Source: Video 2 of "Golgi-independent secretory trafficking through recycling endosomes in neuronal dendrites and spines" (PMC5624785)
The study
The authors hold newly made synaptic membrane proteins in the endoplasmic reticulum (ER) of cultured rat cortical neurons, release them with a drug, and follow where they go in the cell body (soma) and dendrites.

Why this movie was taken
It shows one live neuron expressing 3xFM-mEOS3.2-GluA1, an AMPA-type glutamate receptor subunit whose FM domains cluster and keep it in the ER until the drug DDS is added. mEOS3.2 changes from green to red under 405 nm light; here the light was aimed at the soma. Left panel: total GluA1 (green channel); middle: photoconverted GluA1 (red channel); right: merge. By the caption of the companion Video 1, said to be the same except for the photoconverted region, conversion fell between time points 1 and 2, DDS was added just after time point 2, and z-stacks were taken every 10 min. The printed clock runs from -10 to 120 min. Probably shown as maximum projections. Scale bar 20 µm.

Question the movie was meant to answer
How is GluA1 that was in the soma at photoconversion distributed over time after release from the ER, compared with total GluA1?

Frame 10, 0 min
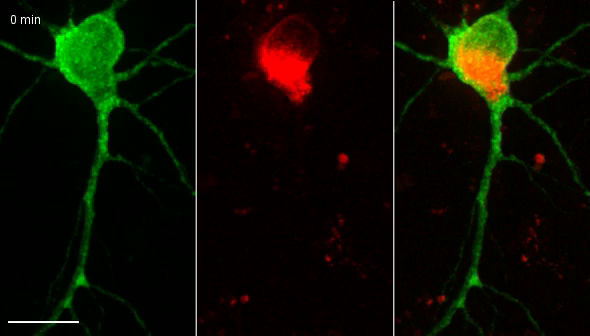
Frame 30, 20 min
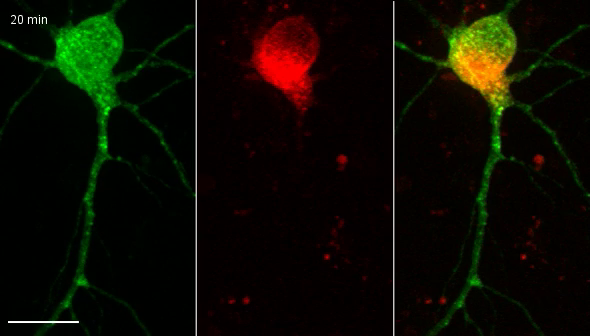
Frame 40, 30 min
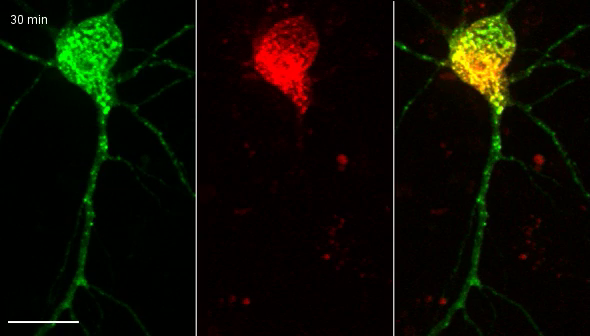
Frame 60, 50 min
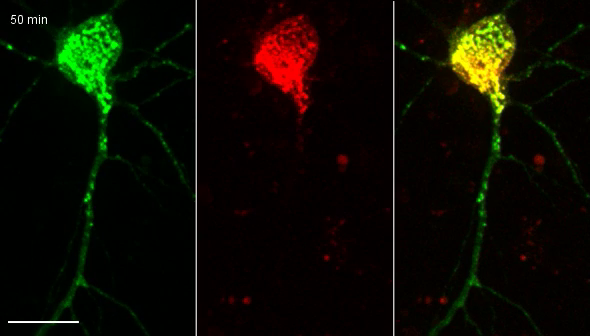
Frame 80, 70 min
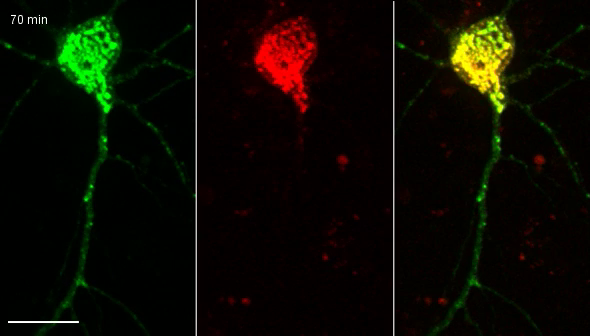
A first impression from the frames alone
Somatic GluA1 may enter dendrites mainly in a short window before somatic exit sites capture it. Seen: the sharp conversion edge at 0 min becomes a smooth tail into the main dendrite by 10 min. By 20 min the trail is longer and faint signal is at side-dendrite bases, while somatic GluA1 is only finely granular. Once the soma gathers into clumps (30-50 min), the trail advances little and becomes beaded at dendritic cluster positions (clearest at 60 min). Inference: free ER diffusion after cluster dissolution competes with capture at exit sites. Dendritic entry would then be set by how long receptor stays mobile in the ER before the soma traps it, rather than by a barrier or by carrier delivery. The later beads would be early-diffused receptor collected by dendritic sites. The notes treat spread and gathering as successive steps but not as a race that sets the soma/dendrite split.

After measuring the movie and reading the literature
Receptor entry into a dendrite slows, cause untested
In one neuron, freed receptor from the cell body builds up in the main dendrite mostly in the first 40 minutes while the cell body gathers it into clumps, yet labelled receptor keeps appearing farther out for about an hour, and the movie cannot show whether gathering in the cell body is what limits entry.

What cannot be tested comes first. The claim that capture in the soma closes a window for dendritic entry needs an ER-exit block, a later conversion, or fast imaging. None is available, and this is one neuron at 14 time points ten minutes apart.

The early spread is real. Converted GluA1 ends near the dendrite base at 0 min; by 10 min the first 2.8 um beyond the edge has gone from 9.6 to 35.8 grey levels, and by 20 min the 5.6-12.7 um stretch has risen too. Some near-base signal may come without release, because the paper's no-drug control creeps at 2 and 5 um but not 10 um.

Net entry is front-loaded: of the gain over 35 um between 0 and 60 min, 76% is present by 30 min and 95% by 40 min, uncorrected. The soma clumps over the same period, from 20-30 min onward, and red beads sit on green dendritic clusters from 30 min.

The trail does not stall, however. Beyond 9 um signal rises from 87 at 30 min to 138 at 60 and 154 at 90; the late gain is 56.5 (95% 14 to 95), while null paths give -12 to +8. Beyond 19 um the gain is insecure without bleach correction. This does not show continued entry from the soma: receptor already inside can move outward. Whether the total still grows after 30 min depends on bleach correction (67, -45 to 122 without; 118, 4 to 159 with).

I tested that directly. A model whose gate shuts at 40-60 min fits best and one shutting at 10-20 min worse; a slow decline with a 70 min half-time is nearly as good. But dendritic green falls too, and when the base bin is dropped, constant entry with dendritic loss ties with the gate. So declining net entry is seen; a closing window, and its cause, are not settled. Post-Golgi carriers, shown by the paper in a bleaching test, could add late signal.

Video 1 also spreads after clumping, but its source is dendritic and it cannot test somatic capture.

The paper reports the end points, 93.3% somatic at 120 min in 7 neurons and graded low punctum signal at 60 min, and states efficient somatic capture and a continuous ER. ER mobility against local export is already discussed in a review. What is left is a modest kinetic detail in one cell, so I score it low.

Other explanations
1. First reader's short window closed by somatic capture, about 25%. For: 76% of 0-60 min net gain is in by 30 min, 95% by 40; gate at 30 min is acceptable (201). Against: best closing time is 40-60 min, when clumping is advanced; causal race untested.
2. Constant entry balanced by loss from the dendrite, about 20%. For: dendritic green falls from 70 to 39 between 30 and 120 min (0.0058/min beyond soma decline); ties once the base bin is dropped; red/green ratio beyond 12.7 um rises to about 90-100 min. Against: all bins, chi2 298-311 versus 165-176.
3. Post-Golgi carriers supply part of late signal, about 35% as contributor (overlaps others). For: paper's bleach test one hour after release, 5 neurons, shows GluA1 puncta reappearing in dendrites, most proximal. Against: nothing here can see carriers at 10-min spacing.
4. Creep without release explains part of the first micrometres, about 25%. For: no-DDS control, 6 neurons, read off the plot: 2 um about 0.14 to 0.20, 5 um about 0.09 to 0.13 in 30 min. Against: 10 um is flat there.
5. Barrier at the dendrite base, about 10%. For: spread is far larger after dendritic conversion (Video 1). Against: source geometry differs; signal does cross.
6. Drift or splice artefact, <5%. Maximum projection could still inflate clustered signal.

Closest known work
Nearest opened: PMC5624785 (source): same construct and experiment, little graded dendritic entry and efficient somatic capture. What is left: the kinetics (n=1) of when net entry slows. 
PMC4595659 (review, opened): confinement of cargo mobility in dendritic ER is linked with more secretion (citing Cui-Wang 2012), and GABAB1 moves through dendritic ER by diffusion plus microtubule transport; same principle of ER mobility versus local export, but not GluA1 and not somatic capture setting the soma/dendrite split. 
PMC7726432 (review, opened): continuous ER and local secretory organelles; no race in the passages read. 
PMC3266556 (Cui-Wang 2012): attempted, not open, not read. 
PMC10118384, PMC8419334: openings only, different question.

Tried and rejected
My first draft called the window 'not supported' because far signal rises after 30 min. The missing test, a gate that shuts while receptor already inside redistributes, went against that, so it is withdrawn. An earlier open-supply fit had disfavoured half-times <=10 min but had no gate. Drift and frame repeats rejected. Profile without pre-image subtraction contaminated by a red spot. Fixed-threshold front unreliable. First model script returned nothing. Bleach correction uses soma red, which may include real loss; both versions reported. Video 1: bleach-corrected proximal signal is at 44% of its 60-100 min mean rise by 30 min, but its source is dendritic, so it does not test the somatic gate. Ten searches found no closer result.

